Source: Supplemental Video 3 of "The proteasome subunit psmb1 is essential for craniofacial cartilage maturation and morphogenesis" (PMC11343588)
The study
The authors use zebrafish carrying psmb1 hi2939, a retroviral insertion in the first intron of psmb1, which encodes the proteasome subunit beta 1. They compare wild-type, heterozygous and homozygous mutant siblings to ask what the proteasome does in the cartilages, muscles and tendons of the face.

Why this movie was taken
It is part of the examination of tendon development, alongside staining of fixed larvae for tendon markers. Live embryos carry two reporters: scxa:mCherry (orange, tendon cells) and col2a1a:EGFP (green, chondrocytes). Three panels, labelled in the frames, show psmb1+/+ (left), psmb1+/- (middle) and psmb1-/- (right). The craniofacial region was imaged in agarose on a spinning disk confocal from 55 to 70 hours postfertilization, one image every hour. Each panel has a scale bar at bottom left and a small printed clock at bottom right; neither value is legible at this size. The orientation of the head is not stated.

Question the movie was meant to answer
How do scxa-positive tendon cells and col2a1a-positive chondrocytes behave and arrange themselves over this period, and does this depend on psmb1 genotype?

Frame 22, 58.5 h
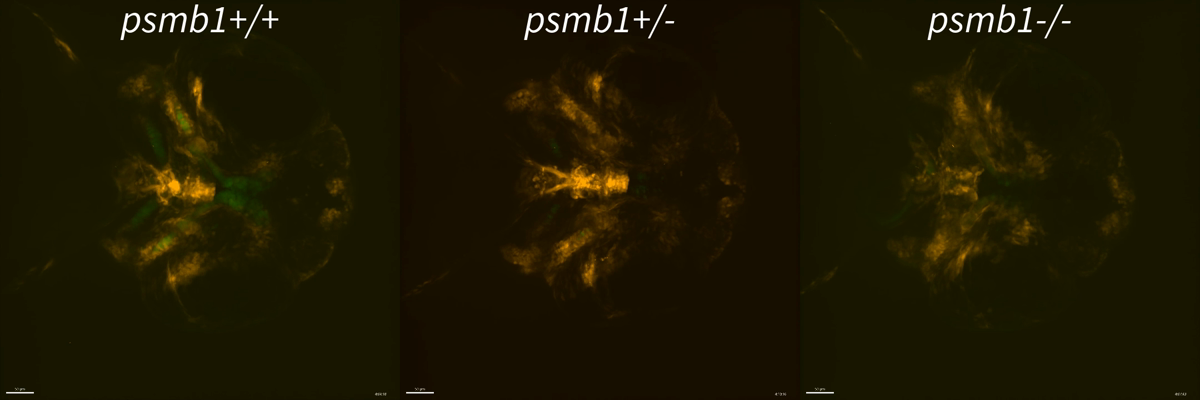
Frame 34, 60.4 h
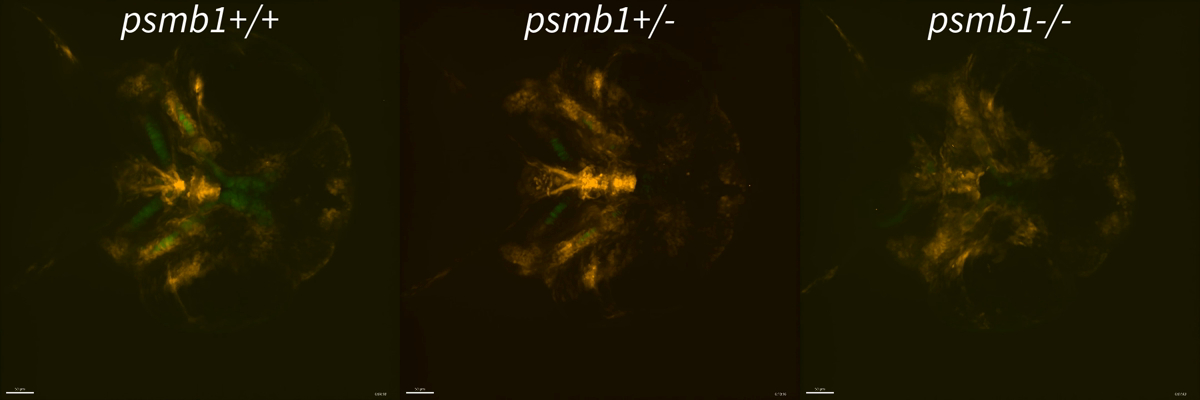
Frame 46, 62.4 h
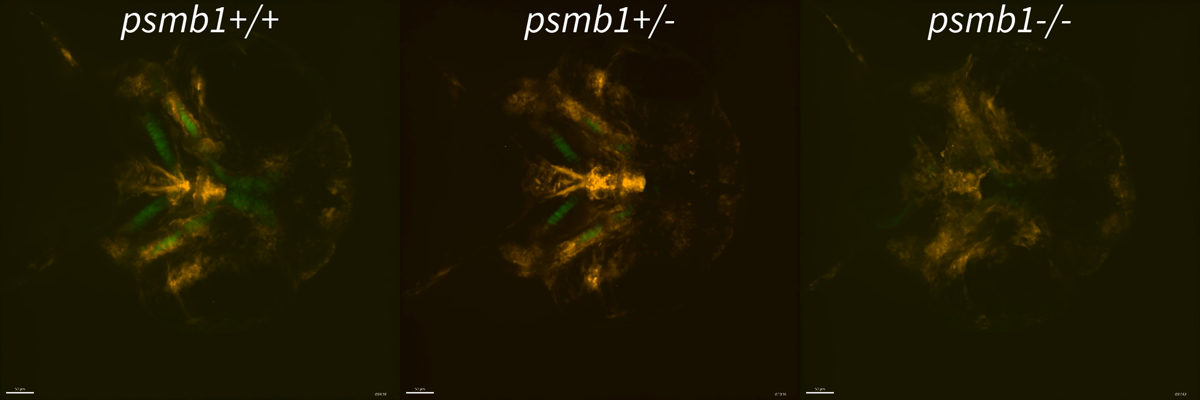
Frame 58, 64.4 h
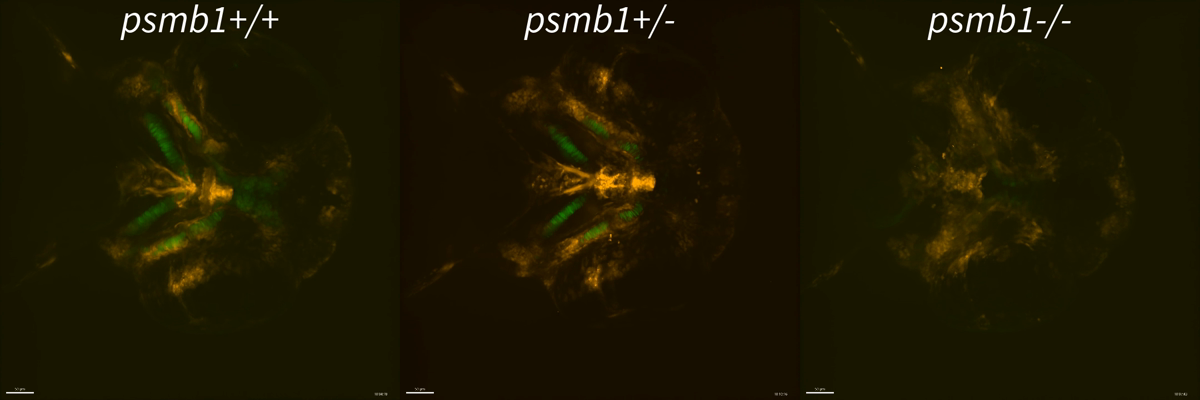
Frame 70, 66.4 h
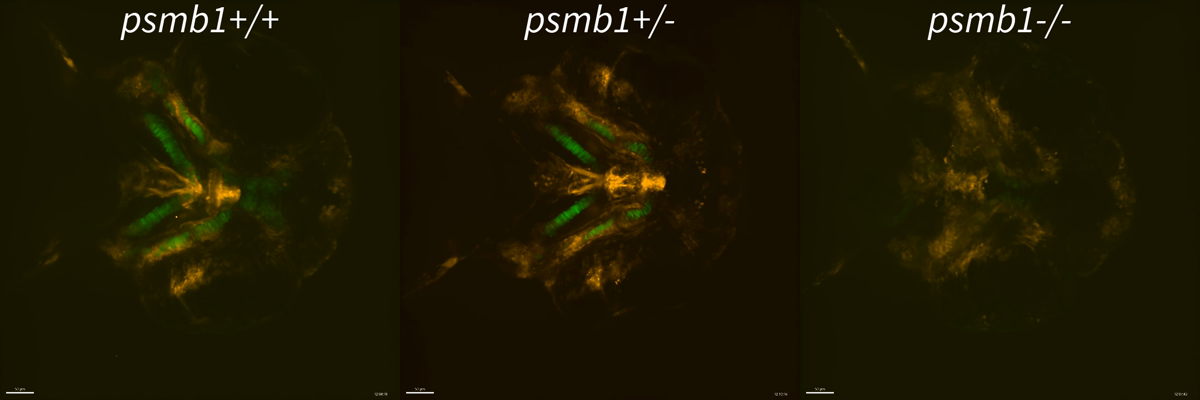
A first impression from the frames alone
Two cartilage settings: one chondrocyte stack emerges inside a pre-existing scxa-positive band, which ends as a sheath, while the ceratohyal rods arise in scxa-poor tissue. Seen: in the heterozygote the oblique bands are solid with scxa:mCherry before any EGFP is detectable. EGFP then appears within them from about 58-60 h. By about 65-70 h a striped EGFP stack is bordered by thin scxa-positive lines, with a solid scxa-positive part left at the rear. The probable ceratohyals light up where little scxa signal was present and never acquire a comparable envelope. Established: progenitors expressing both Scx and Sox9 give rise to attachment-zone cells in mouse. Inference: some mandibular (probably palatoquadrate) chondrocytes may come from scxa-expressing bipotent cells, with the remaining scxa cells sorting to the surface as perichondrium, ligament or attachment cells. Overlap in projection, with cartilage above or below tendon, is the main alternative.

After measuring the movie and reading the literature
Jaw cartilages form where tendon reporter already glows
In two young zebrafish, jaw cartilage rods light up in tissue already bright for a tendon-cell reporter, while the hyoid rods light up in nearly reporter-free tissue; whether any cell carries both colours, or turns from tendon-like to cartilage, cannot be told from this projected movie.

The decisive tests, double-positive cells in single optical sections and lineage tracing, cannot be run on this projected movie. I also did not run a control asking whether mCherry-bright sites without EGFP dim equally. What follows is therefore about place and order, not cell fate.

The movie has about 16 hourly images. After separating the colours, the tendon reporter is present at the site of 7 of 7 tracked first-arch rods (palatoquadrate and Meckel's; two embryos) and nearly absent at 4 of 4 ceratohyal rods. Tracked back to 55 h, rod centres read 53-76 in the palatoquadrate, 31-32 in Meckel's and 4-7 in the ceratohyal. In the heterozygote mCherry precedes detectable EGFP in 4 of 4 rods; the wild-type palatoquadrate is already green at the start. Bleed-through is excluded because the brightest green rods, the ceratohyals, have almost no red.

The later change is less secure. A narrow centre line dims in 7 of 7 rods, but the whole-rod mean falls clearly in only 4 of 7, and in the wild-type lower palatoquadrate it rises. Several flanks dim too, and total wild-type mCherry dips mid-movie. A "sheath" is also too strong: three of four palatoquadrates have a mainly lateral strip, with EGFP on its medial shoulder, as a ligament alongside would give. Fine-scale red and green textures give no support for co-expression.

In the paper's sox10:kaede movie, other fish already have palatoquadrate rods at 55 h, so late EGFP may mark maturation of existing rods rather than conversion of tendon cells.

The paper calls the scxa/tnmd strips palatoquadrate tendons (Figure 5D); I found no comment on reporter order or on the contrast between elements. The nearest paper, PMC12912267, uses the same reporters and states that scxa:mCherry labels facial mesenchyme at about 2 dpf before restriction to ligaments and tendons, with chondrocyte clusters among sorted cells. Mouse Scx is transient in some chondrogenic cells, and zebrafish scxa and sox9a overlap at attachments. What remains new is the timing and the difference between rods, in one embryo per genotype.

I judge overlap with neighbouring ligament and tendon about one half, some reporter inside pre-chondrocytes about 0.4, and a whole-rod, first-arch-specific phase worth reporting about 0.18. Single sections of the original stacks at 55-62 h would largely decide it.

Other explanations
1) Overlap in projection: mc-pq ligament, pq-adductor tendon and perichondrium lie over or beside the rods and shift as the rods widen. FOR: lateral strip in 3 of 4 pq; lower pq keeps its mCherry; source Figure 5D strips called palatoquadrate tendons; mc-pq ligament named in print. AGAINST: centre dimming in 7 of 7 by patch correlation, which static overlap would not give, though moving tissue would. About 0.5.
2) Bipotent scxa cells split into cartilage and a sorted sheath (first reader). FOR: mouse Scx+/Sox9+ progenitors; zebrafish scxa/sox9a double cells at attachments. AGAINST: those are attachment cells; sox10 rods pre-exist; no cell followed; two-sided sheath in a minority. About 0.07.
3) Display artefact as the whole cause: green bleed into red is refuted by ch (E about 100, R about 0); blending is about 6 levels; partial global dimming in wt is possible. About 0.03 for the mCherry contrast, higher for part of the dimming.
4) Genotype effect: one embryo each; wt is simply further on. Not testable.

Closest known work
Nearest: PMC12912267 (opened). Same scxa:mCherry and col2a1a:GFP reporters; states scxa:mCherry labels facial mesenchyme at about 2 dpf and becomes restricted; sorted cells include chondrocyte and perichondrium clusters. Differs: 5 and 14 dpf, no onset movie or pq/Mc versus ch comparison in passages read. What is left as new is only the timing and the contrast between these rods in two embryos.
PMC10445799 (opened): scxa/sox9a co-expression in attachment-site tenocytes at 48-72 hpf; names mc-pq ligament. Not whole rods.
PMC5739505 (opened): tenoblast time-lapse; scxa;sox9a double cells at the sternohyoideus tendon, not at the mandibulohyoid junction.
PMC5361204 (opened): mouse Scx transient in a chondrogenic subpopulation; entheses, ribs, sesamoids.
PMC6662971 (opened): scxa/scxb mutants and Mc-pq ligaments; no substantial cartilage phenotype in scxa single mutants, dysmorphogenesis in double mutants.
PMC7707462 (abstract only): mouse Scx+/Sox9+ enthesis cells.

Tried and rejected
Cell-scale R-E correlation: no support for co-expression. Selective dimming as a firm result: rejected because methods disagree (4 of 7 clear by mask mean versus 7 of 7 by narrow centre) and some flanks dim too. Two tracking methods give different frame-1 centres for het upper pq (about 31 versus 53). Green bleed-through: rejected. Whole-field bleaching: rejected in het; partly open in wt (596->485 before recovering). Mutant panel as negative control: EGFP too weak. Movie 2 muscles: other fish, cannot be registered. Searches for zebrafish scxa lineage tracing into cartilage rods: none seen in titles and openings. Not run: dimming control at mCherry-bright sites lacking EGFP.

